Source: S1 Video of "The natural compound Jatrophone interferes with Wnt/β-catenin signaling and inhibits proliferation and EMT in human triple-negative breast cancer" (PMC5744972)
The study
The authors treat cultured triple-negative breast cancer cells with Jatrophone, a diterpene from Jatropha plants, and test what it does to Wnt/β-catenin signalling, proliferation, cell death, EMT markers and migration.

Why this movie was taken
It is the vehicle control (no Jatrophone; vehicle is DMSO) for a wound healing assay; a companion movie shows Jatrophone-treated cells. MDA-MB-231 cells were grown to 90-100% confluence in a 96-well plate, scratched with a mechanical wounder, washed with PBS and imaged in an IncuCyte S3 live-cell system. Single panel, greyscale transmitted-light images, no fluorescent marker. The darker shading at left and right has the same outline in the first and last frames; the paper does not explain it, but it is probably a software overlay marking the area outside the initial scratch. 10 frames; printed clock runs from 0:00 to 18:04 (h:min), about 2 h apart if evenly spaced; the paper's text says 16 h. Scale bar in µm, apparently 300 µm.

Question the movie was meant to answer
Do vehicle-treated cells move into the scratched area over this period, and how far?

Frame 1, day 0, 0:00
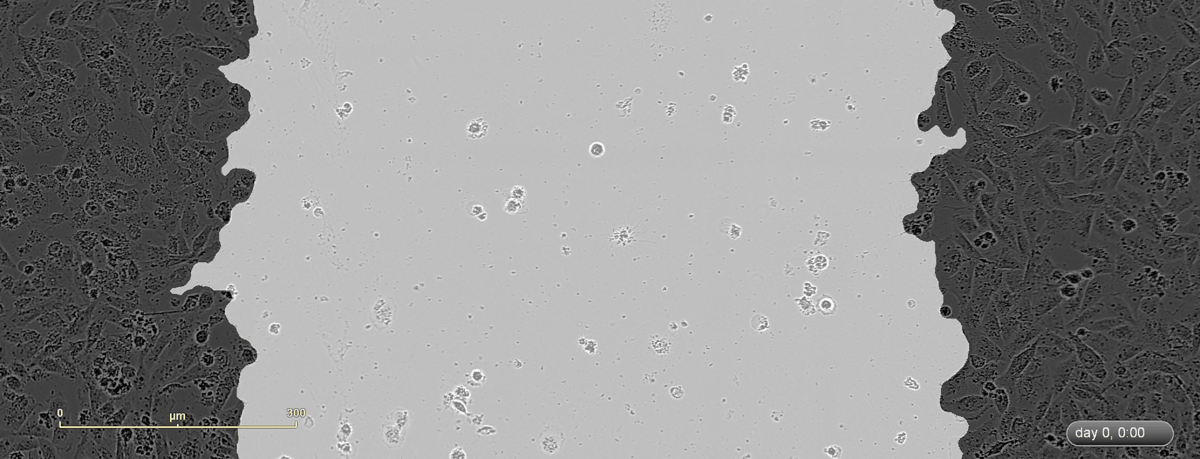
Two banks of MDA-MB-231 cells face a freshly cleared strip of plastic, and most have yet to respond to the space. This triple-negative line is known from other work to be mesenchymal, with E-cadherin held down by Zeb1 [PMC13607604], so its cells tend to migrate individually or in loose streams rather than as a tight epithelial sheet. A cell at a free edge normally polarises, pushes out a lamellipodium by Rac- and Arp2/3-driven actin assembly, grips the substrate through integrins and pulls its rear forward with actomyosin.

This vehicle control asks how far that machinery carries cells without Jatrophone, giving the baseline for judging the drug. Division could also help fill the space, since no proliferation block is mentioned.

At time zero the gap is roughly 900 µm wide, many cell lengths, and holds no elongated cells, only scattered rounded or granular bodies. Most are probably detached cells and fragments left after the wash, but a few have a thin flat skirt around them, so they may still be attached and alive. A band of faint fibrous residue, probably membrane and matrix left by torn-off cells, runs along the gap roughly 85-140 µm from the left margin. The margins are ragged, as expected when cells are torn away. Behind them, the left bank is mostly granular, compact cells with many round ones, while the right bank is better spread and already has some tapered cells; both have small bare patches. Rounded cells could be dividing, damaged or dying; a single unlabelled frame cannot separate these.

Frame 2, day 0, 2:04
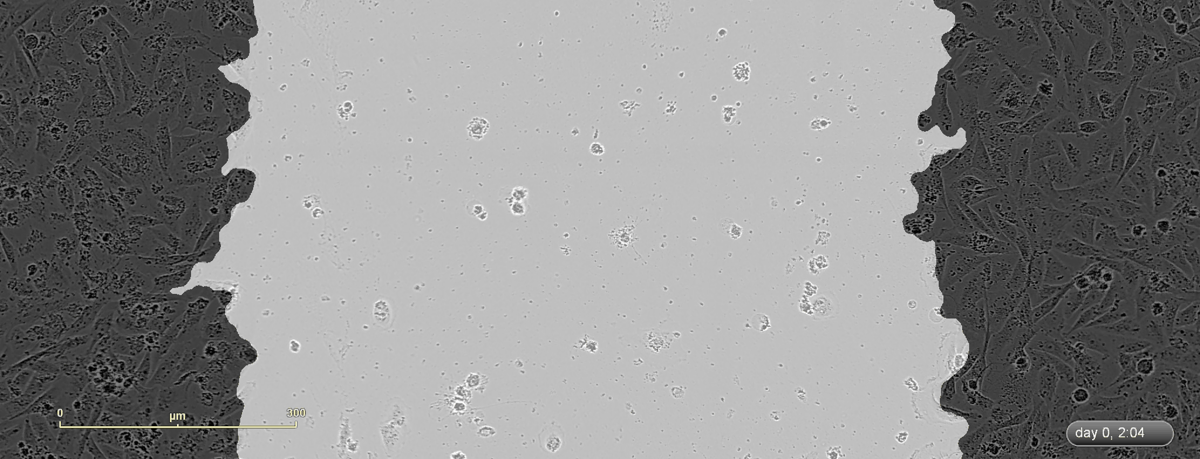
The cells are loosening and repolarising, but the banks have barely begun to advance. Behind both margins, many cells are longer and more sharply tapered than at time zero, and their neighbours have rearranged. In the right bank, cells have covered a small bare patch, so they are motile even away from the wound. Probably actin-driven protrusion and adhesion turnover are reorganising cell shape before much net movement across the gap.

At the edges, thin lamellae and a few cell bodies now cross the starting line in places, including a notch in the right margin. They reach at most a few tens of micrometres, a small fraction of the gap.

Most bodies in the gap stay put, but a few have flattened or changed outline, so some are probably surviving, attached cells rather than debris. Several smooth, round cells have appeared in the right bank; they could be entering mitosis or detaching, and no division is resolved.

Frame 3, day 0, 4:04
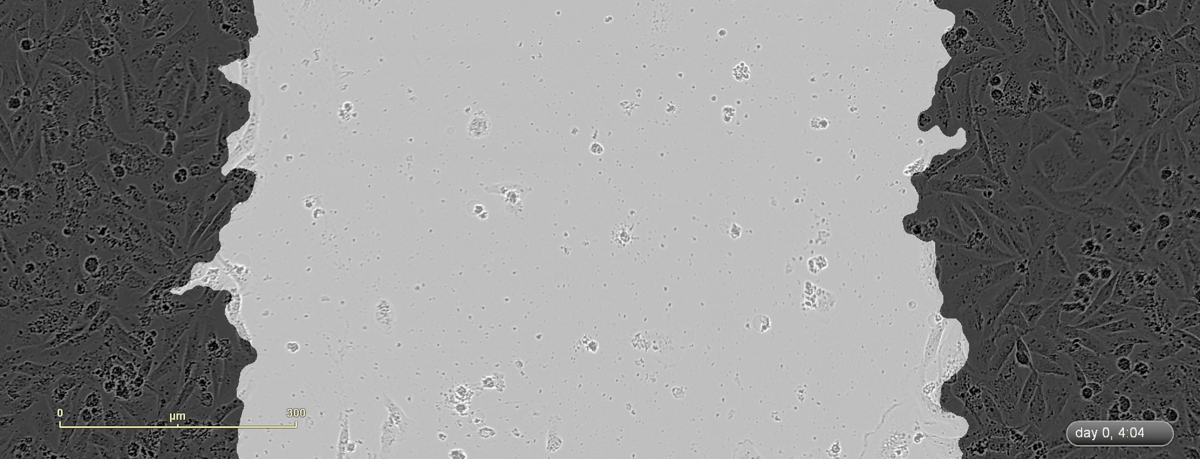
The edge cells are turning shape change into slow, patchy invasion. On both margins, spread cells now occupy notches that were nearly empty at 2:04, and flat lamellae reach past the starting line. Most reach only a few tens of micrometres. Near the lower right margin, a very thin, broad sheet extends roughly 100 µm into the gap; it may be one cell's lamellipodium or a separately spread cell. Some stretches have not moved, which fits cells advancing singly rather than as a cohesive sheet. Probably Rac-driven actin assembly is extending these fronts while new integrin adhesions hold them.

Several bodies in the gap have flattened, including a formerly rounded pair near its centre, supporting the idea that some are attached, living cells.

Behind the right edge, cells have swung into new orientations. One large, smooth round cell has been replaced by two smaller adjacent ones, suggesting a division, though two-hour sampling cannot confirm it.

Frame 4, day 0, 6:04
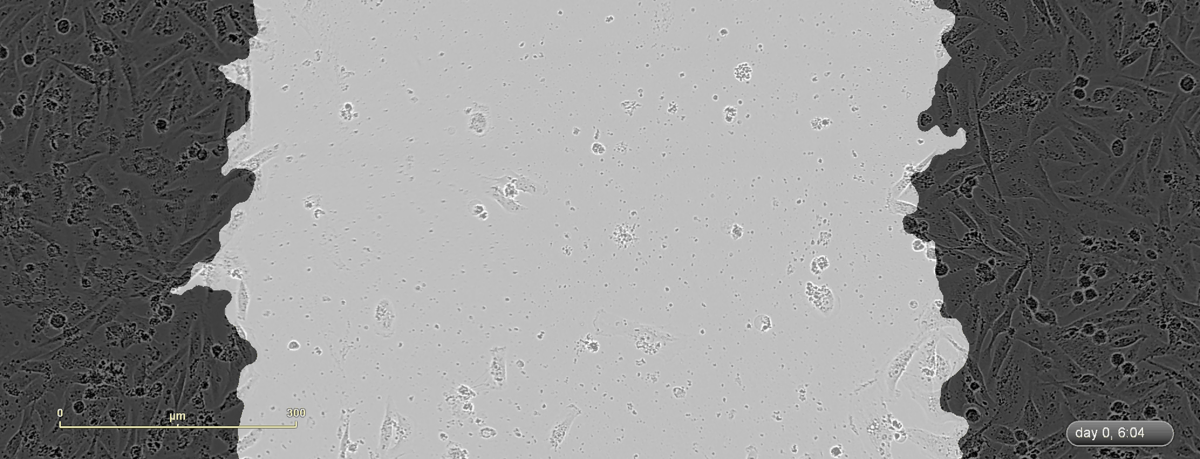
The edge cells are still invading singly, and a few have moved from thin protrusions to whole-body entry. Near the lower right margin, an elongated cell now lies several tens of micrometres beyond the starting line, while on the left a tapered cell in a notch points about 30 µm past the neighbouring tooth of the margin. Probably polarised actin assembly and new adhesions at the front are now paired with actomyosin pulling the rear. The broad thin sheet at lower right has held and slightly extended its ruffled front, now roughly 115-145 µm in, and the granular cell body has shifted forward behind it, so the sheet is probably that cell's lamellipodium. Most of the margin has hardly advanced and the gap elsewhere remains close to 900 µm.

Several cells within the gap have spread or become spindle-shaped, strengthening the case that some survived the scratch and could later add to apparent closure.

Behind the right edge, cells keep rearranging. A new pair of similar round cells could be recent daughters, but the pair suspected of dividing by 4:04 is still round and side by side, so loose attachment or damage is also possible.

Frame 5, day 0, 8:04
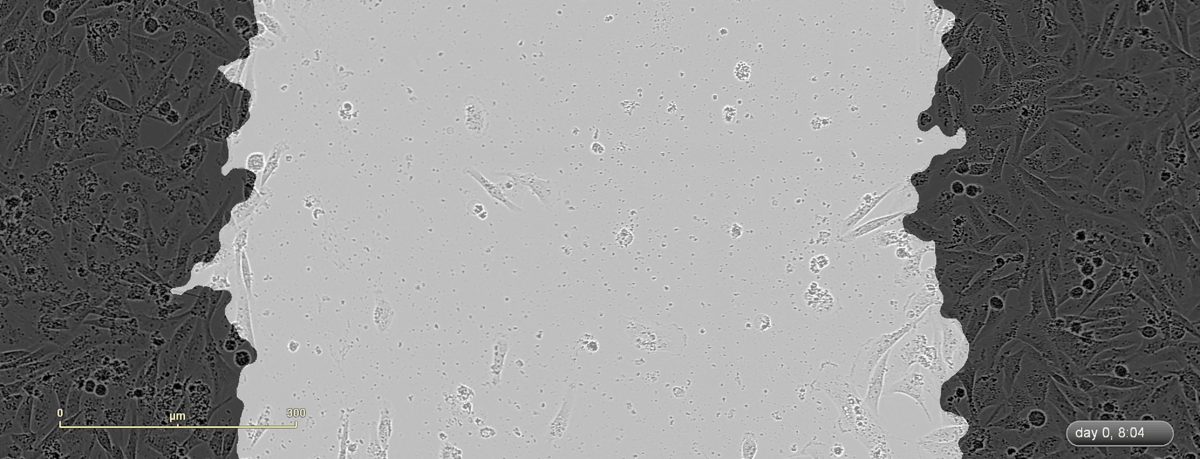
Single-cell invasion is picking up at the right margin, where two slender cells now lie side by side with their tips roughly 80-90 µm into the gap; one edge cell was bunched there at 6:04. Farther down that margin, a long cell has stretched to a similar depth, and beside it the broad granular cell has elongated, its lamella reaching about 160 µm. The shared direction suggests stable polarity, probably with Rac-driven protrusion at the front and Rho-driven contraction at the rear. The left edge lags: cells cover about half as much of the zone 50-100 µm past the line as on the right. One tapered cell has come clear of the upper notch, its tip about 70 µm in, but another has elongated along the margin rather than across it. A smooth round cell has appeared in that notch, possibly entering mitosis. Most of the gap remains open.

Near the gap's centre, the flattened pair has separated into spindle-shaped and flattened cells, strong evidence that these survivors are alive and motile.

In the right bank, several round pairs have disappeared or flattened, consistent with daughters respreading, though detachment could also remove them. One cluster of round cells has sat in nearly the same place since at least 2:04, making mitosis a less likely explanation for it.

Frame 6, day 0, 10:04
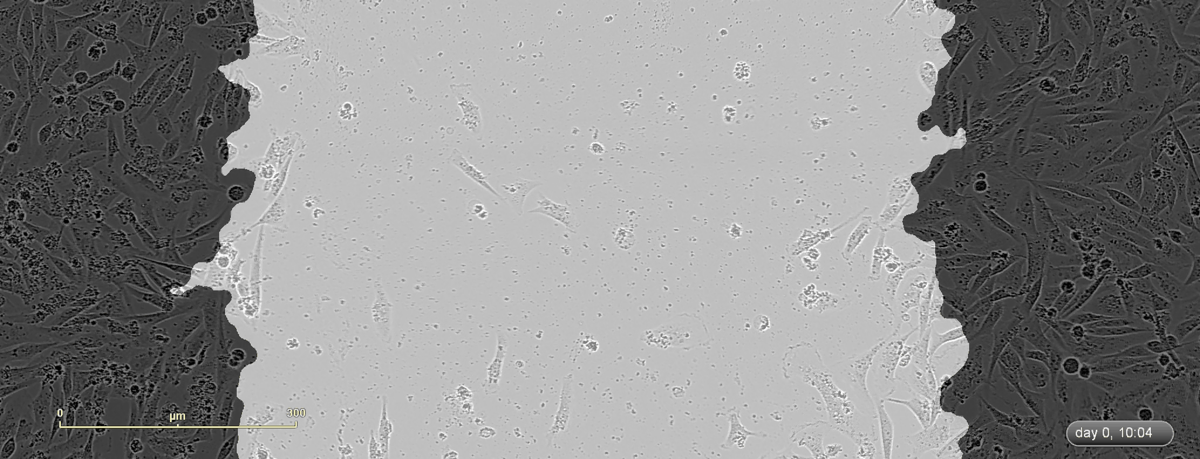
Invasion has shifted from edge protrusion to whole cells leaving the margins. At the right, the slender pair seen at 8:04 has given way to a loose stream: one elongated cell lies clear of the bank with its front about 150 µm into the gap and a long rear process pointing back to the bank, and others follow separately, in keeping with weak cell-cell adhesion. Farther down, the granular cell has moved on, and its broad, thin lamella now reaches roughly 200-230 µm past the starting line. Probably Rac-driven actin assembly has kept that front advancing.

The left bank is closing the difference: cells in the upper notch and near the top of the margin reach 60-100 µm in, and the first 100 µm is now covered almost as well as on the right. Spread and rounded cells occupy the deep notch and spindle cells behind point toward it, suggesting that polarity extends beyond the first row. Near the lower left edge, two touching round cells replace one large smooth one, a plausible division that two-hour sampling cannot confirm.

The central pair now shows as three cells: two spindles roughly 110 µm apart with a thin flat cell between them, either a third survivor hidden in the clump or a daughter. Contact with the bank is therefore not needed for motility. Most of the gap remains open.

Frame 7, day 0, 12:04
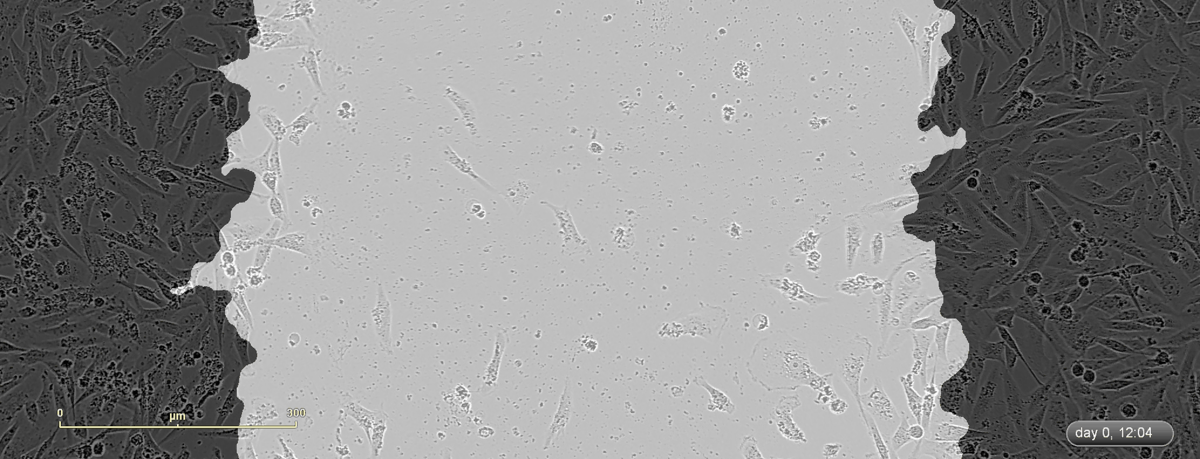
The left bank has drawn level over the first 100 µm, so invasion is under way from both margins, still as separate cells. Spread and spindle-shaped cells lie roughly 80-110 µm past the left starting line at several places, including the deep notch. Behind them, a long tapered cell points toward the edge where a round cell sat at 10:04. The earlier delay may mean these cells needed longer to repolarise after injury. Probably as front cells leave, they free space that lets followers protrude.

At the right, the leader has drawn in its long rear process and become compact beside old debris, probably through actomyosin contraction and release of old adhesions. The deeper spindle next to it, its tip about 225 µm in, is not from the bank: it is a survivor that was round in the gap at the start and has now stretched out. The granular cell's lamella has reached about 270 µm.

Two similar round cells replace one in the left notch, suggesting division, though a neighbour could have rounded up. One central survivor has turned without travelling far, as expected of wandering without a bank's guidance.

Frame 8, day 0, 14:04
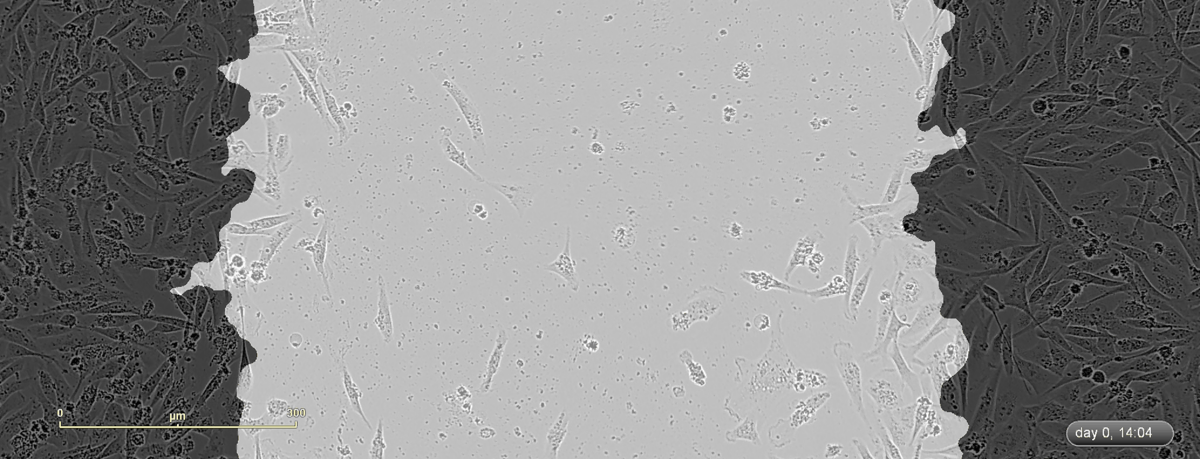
Both banks now feed separate cells into the gap, and followers behind the left edge are lining up. Near its deep notch, several cells have become long, parallel spindles, and a bare patch has opened beside them, so this bank is loosening rather than moving as a sheet. Probably space ahead and contact guidance along neighbours together orient Rac-driven protrusion. Slender cells from the upper left bank reach about 130-145 µm into the gap, but they now run more along the margin than across it, where the faint residue of torn-off cells was visible at the start. That residue may be guiding them, which is a guess.

At the right, the leader is still compact beside the debris, about 170 µm in. The survivor below it has stretched further, its front now some 250 µm past the start with a long tail trailing toward the bank. The granular cell's lamella reaches roughly 280 µm. A neighbouring cell has lost the lamella at one end and now shows one at the other, so polarity can reverse within two hours.

One central survivor has moved about 50 µm. The suspected daughters in the left notch have not flattened: one large round cell remains with smaller bodies, weakening the division reading. The middle of the gap remains largely open.

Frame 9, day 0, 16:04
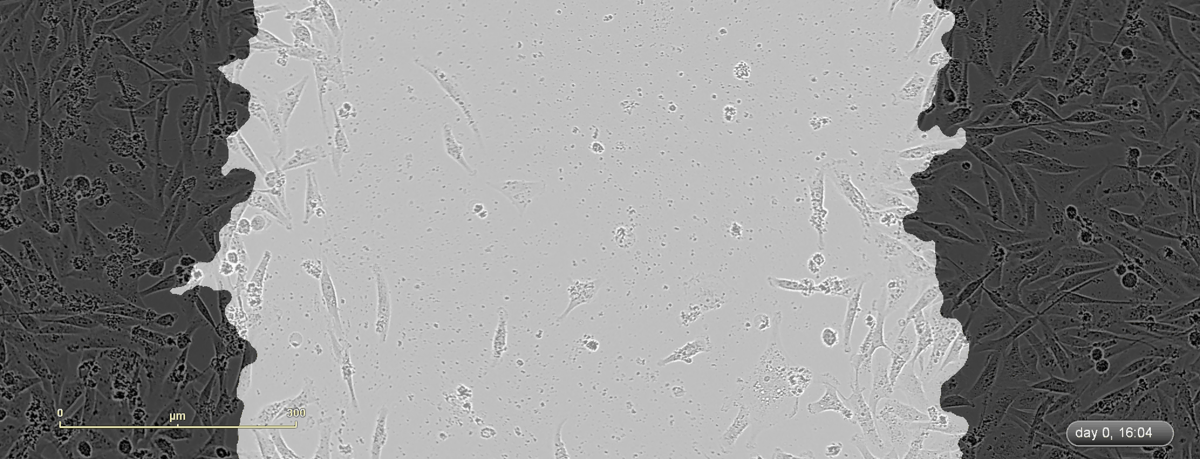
By 16 hours, the time the paper cites, both banks are filling in behind their front-runners rather than pushing the furthest front deeper. On the right, two spindle cells now lie roughly 80-130 µm past the starting line where cover was sparse; the deeper, granular one may be the leader, which is no longer beside its debris. The survivor lower down has pulled its tip back from about 250 to 210 µm, and the granular cell's lamella has not advanced. Probably local Rac activity is fading there while contraction reshapes the cells, so the most advanced tip is a poor measure of net migration.

On the left, more tapered cells occupy the first 130-150 µm, with the outermost lying along the band of residue. Behind the deep notch, a tapered cell and several round ones now occupy part of the bare patch while another has opened nearby, showing continued loosening and neighbour exchange. Just above that notch, two similar round cells sit side by side where spindles lay before; they could be daughters or two cells that rounded up.

A smooth round cell has appeared near the lower right front, close to where a spread cell lay before; mitotic rounding is possible. Central survivors have moved up to about 40 µm, and most of the gap's middle remains open.

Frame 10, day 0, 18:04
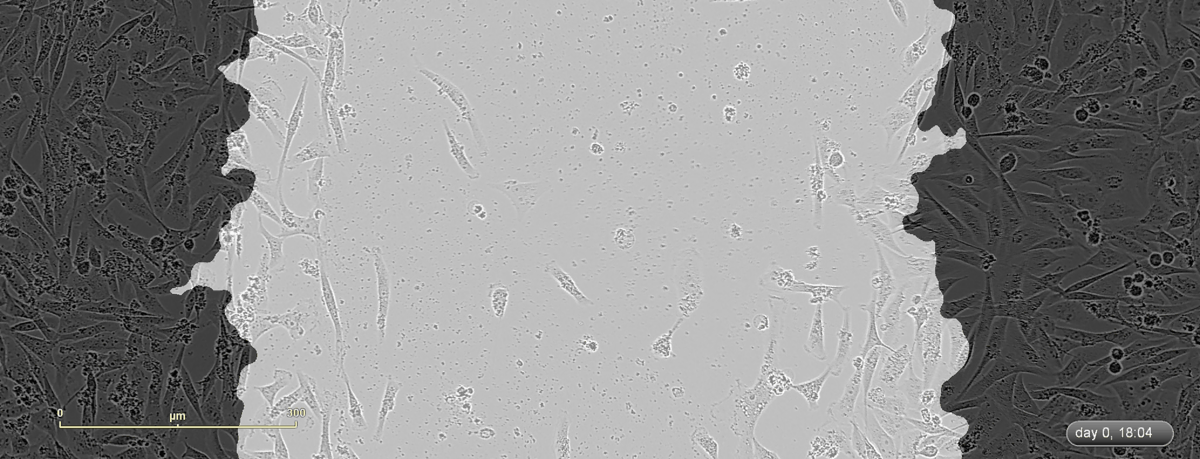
By 18 hours, vehicle-treated cells have invaded from both sides without closing the wound, and their advance remains individual and reversible. At lower right, the granular cell's lamella reaches roughly 290 µm past the starting line, while the survivor above it has held its tip near 210-220 µm; probably local Rac-driven protrusion and contraction keep alternating.

On the left, bank-derived spindles form a loose front about 130-150 µm in. They lie end to end along the margin, over the band of residue seen at the start, and cell cover falls by nearly half just beyond it, so old tracks may be steering cells sideways. Two spindles deeper, about 180-190 µm in, lie close to granular bodies present at the start and are probably survivors.

The smooth round cell at lower right is gone and an elongated cell lies nearby, consistent with respreading, but no daughter pair is clear. The deep left notch has largely emptied of its round cells, which may have moved, flattened or detached.

One survivor far from the banks has become compact and another a slender spindle. The middle, several hundred micrometres wide, is still mostly bare: the baseline here is substantial migration, with incomplete closure.

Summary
MDA-MB-231 cells invaded the gap by repeated protrusion and retraction of single cells, not as a sheet. At 0:00 the strip, nearly 900 µm wide, held rounded or granular bodies, a few still flattened at their rims. By 4:04 cells behind the margins had lengthened and thin lamellae filled the notches, but net advance was slight. From about 8:04 elongated cells moved in from the right; the left bank drew level over the first 100 µm by 10:04-12:04. By 18:04 loosely spaced cells covered roughly half to two-thirds of the first 100-150 µm on each side, while the middle stayed mostly bare. Rac-driven protrusion and actomyosin contraction probably power this cycle, though the movie shows only shape and position. Division may have contributed: large round cells gave way to touching pairs at 4:04 and 10:04, but none was resolved.

The deepest cells are not all from the banks. The right-hand spindle reaching 210-250 µm was round in the gap at 0:00, and two left spindles about 180-190 µm in lie close to early bodies. The granular cell at lower right, with a lamella to about 290 µm, came in by the field's lower border, so its origin is unseen.

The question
Yes: vehicle-treated cells move into the scratch, but do not close it by 18:04. Comparing 0:00 with 10:04, 14:04 and 18:04 shows this clearly, because the starting outline stays fixed. Cells plausibly derived from the banks reach about 130-150 µm per side, a net 7-8 µm per hour, although single survivors moved up to about 25 µm per hour. The farthest tips are less trustworthy as a measure of bank migration. So the movie answers "do they move?" clearly and "how far?" only partly. Survivors, possible division (scratch closure alone cannot separate it from migration [PMC12578354]), two-hour sampling and a single field limit the estimate. The movie alone says nothing about Jatrophone; that needs the matched treated wells and replicates.

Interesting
1. Scratch survivors repopulate the gap. Bodies spread into spindles by 10:04, some far from either bank, and a central pair became three cells. They could inflate closure without migration from the margins; in the companion treated movie most such bodies stay rounded, so the comparison could mix survivor spreading with bank migration. I am confident for the central cells and the right-hand spindle, less so near the left edge. Test: label nuclei, track from time zero and score only bank-derived cells.

2. The left bank starts late, then turns sideways. At 0:00 it looks more granular than the right; it lags by about 2 h in the first 100 µm and up to 4 h deeper in. Its front then settles along a band of faint residue, 85-140 µm out, where cells lie parallel to the margin. Injury could set the delay and contact guidance on old tracks the turn. The lag and alignment are clear, the causes guesses. Test: a membrane-integrity dye at each margin, matrix or membrane staining of the band, and comparison with residue-free barrier-insert gaps.

3. Fine particles increase roughly threefold across the gap between 0:00 and 18:04. They also increase, about twofold or more, in the treated companion, so they are not special to the control. They could be shed cell fragments or vesicles, settling debris, or medium or vehicle precipitate; a focus change could exaggerate them. Low confidence. Test: cell-free wells with and without DMSO, plus membrane and annexin V staining.

